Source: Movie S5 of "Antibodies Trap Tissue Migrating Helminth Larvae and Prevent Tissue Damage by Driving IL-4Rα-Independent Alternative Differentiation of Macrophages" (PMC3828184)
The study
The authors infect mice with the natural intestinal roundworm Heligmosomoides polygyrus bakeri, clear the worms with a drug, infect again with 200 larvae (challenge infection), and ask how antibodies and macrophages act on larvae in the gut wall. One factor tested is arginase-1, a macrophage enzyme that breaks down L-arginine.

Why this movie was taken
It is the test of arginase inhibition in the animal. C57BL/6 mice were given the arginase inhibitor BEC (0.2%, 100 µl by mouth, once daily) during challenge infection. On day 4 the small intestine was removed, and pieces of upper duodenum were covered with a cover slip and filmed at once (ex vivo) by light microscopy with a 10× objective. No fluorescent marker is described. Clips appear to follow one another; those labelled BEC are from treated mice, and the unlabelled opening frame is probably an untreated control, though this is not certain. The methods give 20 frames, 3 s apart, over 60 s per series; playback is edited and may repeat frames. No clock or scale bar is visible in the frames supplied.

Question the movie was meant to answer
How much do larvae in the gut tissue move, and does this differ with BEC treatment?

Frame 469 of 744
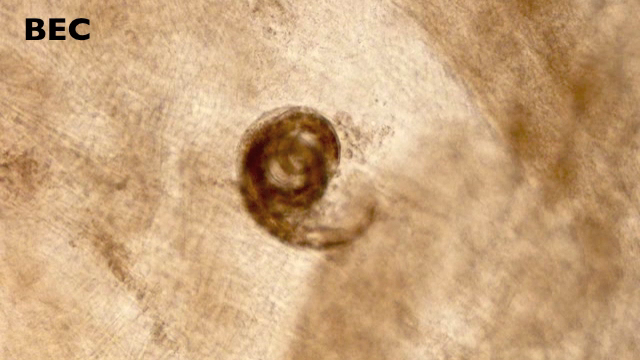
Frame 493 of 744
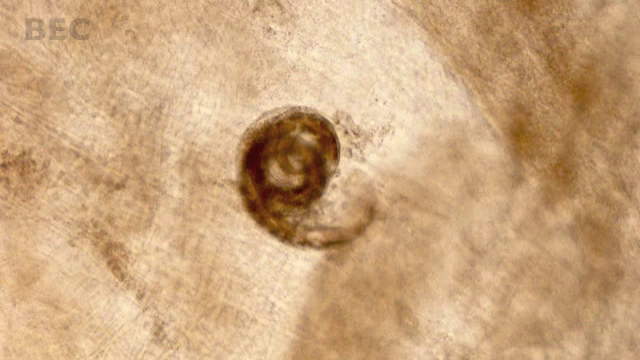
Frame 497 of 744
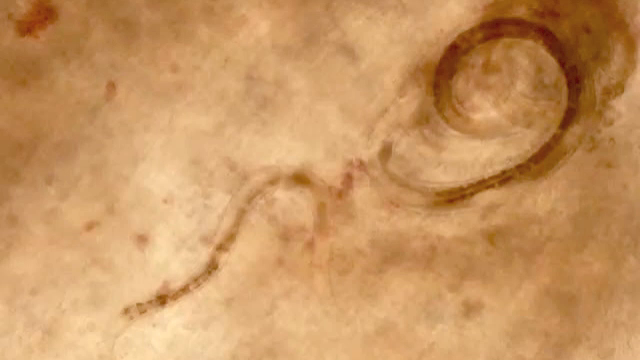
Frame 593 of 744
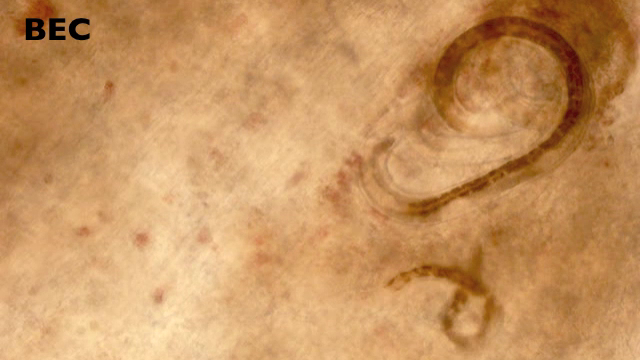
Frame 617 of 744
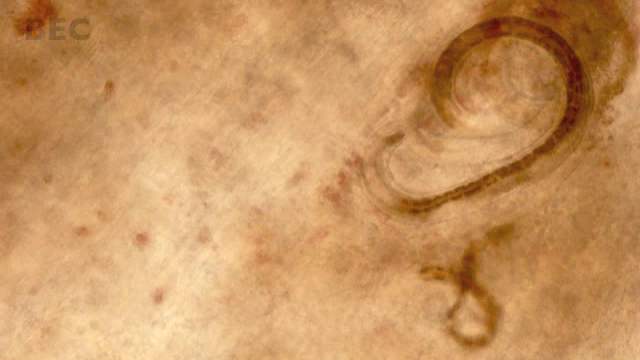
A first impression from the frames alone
The crawler first sweeps sideways through its surroundings instead of following a fixed burrow. Frames: between 497 and 508 the crest of the body moves by clearly more than one body width and the trailing part swings to a new line. Only from about 529 do body segments follow one another through nearly fixed bends. Nearby reddish landmarks are not visibly dragged. Established: a nematode gripped by a firm medium slides along its own track, whereas lateral slip means weak resistance. Inference: the worm may begin in a fluid film, a mucus layer, a large cavity or the plane under the cover slip, and only later meet firmer tissue. If so, its freedom to move could come from its location and not from loss of arginase-1 restraint. This bears directly on the only vigorous movement in the movie.

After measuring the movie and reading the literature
A roaming worm slips sideways, then follows itself
In one of six clips, the only larva that crawls in the open first skids sideways by nearly the width of its gut line every 3 seconds, then within about 10-15 seconds follows its own path, so it does not begin in a fixed burrow, although what it is crawling in is unknown.

What cannot be tested comes first. The movie has no depth information or tissue label, and one crawling larva, under BEC, with no control crawler. Where the larva lies, what stopped its slipping, and whether the drug matters stay open.

A worm held in a firm burrow moves like a train: each part goes where the part ahead has been. Sideways slip means the surroundings give way. In one of six clips a slender larva crawls beside a coiled one. Only every sixth frame is new, and the field is steady to a third of a pixel. In the first two steps the body lands about 12 px off its old line; retracing noise is 0.6 px. From 509-515 it lands 5.5 px off, and later 2-3 px. The middle of the body shows the switch most clearly: 14 and 13 px, then 3.5 px or less, while forward slide stays near 50 px. The tail lags until about 529. So the reader's switch is real but earlier than stated, and each sideways step is about one gut line, probably half a true body width.

The reader's claim that landmarks stay put is wrong for two nearby ones. A reddish patch is pushed some 15-20 px and stays; a spot touched by the tail moves and drifts back past its start.

A fluid film also fits poorly. Two larvae in fluid slip more per unit slide in all 18 usable steps (0.35 or more, against at most 0.21) and make little net progress, whereas the crawler's travel is nearly straight. The coiled neighbour's limb slides 31 px along itself with 3 px sideways. The crawler therefore begins between these extremes. I think it starts without a fixed burrow (85%) and, less surely, that soft surroundings gave way to firmer ones (50%). Against this, its tail blurs while it slips, so some depth change is likely, and a change of steering would look similar.

Size is a second caution. The crawler is near the length of free larvae in Movie S6 and slimmer than its neighbour; the paper says L4 move less than L3. Stage and place may explain its vigour, but scale is unverified.

The paper scores first-against-last-frame overlap and plots it in Fig 5G; it does not describe slip. The mechanics are known in C. elegans, with a parallel in filarial larvae. New is one measured case in explanted gut. It does not refute Fig 5G.

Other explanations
1. Behaviour: the worm changes posture or steering while the medium is constant (0.25). For: early broad arch; the change lasts only two steps. Against: forward slide does not change at the switch. Not separable from the lead here.
2. Depth change or roll makes or adds apparent slip (0.15). For: the tail blurs during slip. Against: the mid-60% of the body shifts coherently by 13-14 px.
3. Embedded throughout and tissue carried along (0.1). For: two nearby landmarks move. Against: other spots are still and the tail leaves 73 px of ground in one step.
4. Open fluid film: largely against, see S6. A thin film with wall contact is not excluded.
5. Codec or drift (<0.03): background sharpening also occurs in clips 3 and 6; drift <0.4 px.
6. Release by loss of arginase-1: untested. It could coexist with any of these.
STAGE: dark line 264-308 px plus a clear tail is near free S6 larvae (308-343 px), and the crawler is slimmer than its coiled neighbour (12.5 or 10.5 against 15.5 px). An L3-sized larva is possible (about 0.5); display scale is unverified and no stage marker was seen.

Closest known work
PMC2430527 (opened at passages): C. elegans crawls on agar with very little slip, swims with great slip, and posts supply lateral support. Nearest known: same principle, different species and artificial medium.
PMC6603047 (opened at passages): filarial larvae in a void cannot propel themselves directionally without a surrounding matrix. Nearest in a parasite in tissue; no slip-to-track switch in the passages read.
PMC11461085 (opened at passages): adult H. bakeri in viscous and structured media; no larvae in tissue.
PMC10109486 (opened at passages): Arg1 in haematopoietic and endothelial cells is dispensable for larval trapping; no locomotion.
PMC9705251 (opened at passages): larvae are L4 by day 3-4.
PMC4277086 (abstract only).
Left as new: one measured slip-to-track switch by an H. polygyrus larva in explanted gut.

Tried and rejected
Codec sharpening as a focus jump: also in clips 3 and 6. Stage drift: rejected. Phase correlation on the coiled larva failed from a software argument; replaced by template matching. Red-patch centroid was contaminated by the worm; replaced by template and edge tracking, weak at 497 and 503 (r about 0.85), and the 497 match (9 px) does not fit a steady push, so only 503-527 is used. First S6 slip values included self-overlapping midlines and unoriented ends; redone with orientation and length >=300 px. Crawler XOR (12,564 display px) cannot be compared with Fig 5G: unknown scale. The slip ratio is not zero later (0.06-0.12, above noise), so 'follows its track' is approximate. At 557-563 the worm hardly advances, so that step gives no ratio.

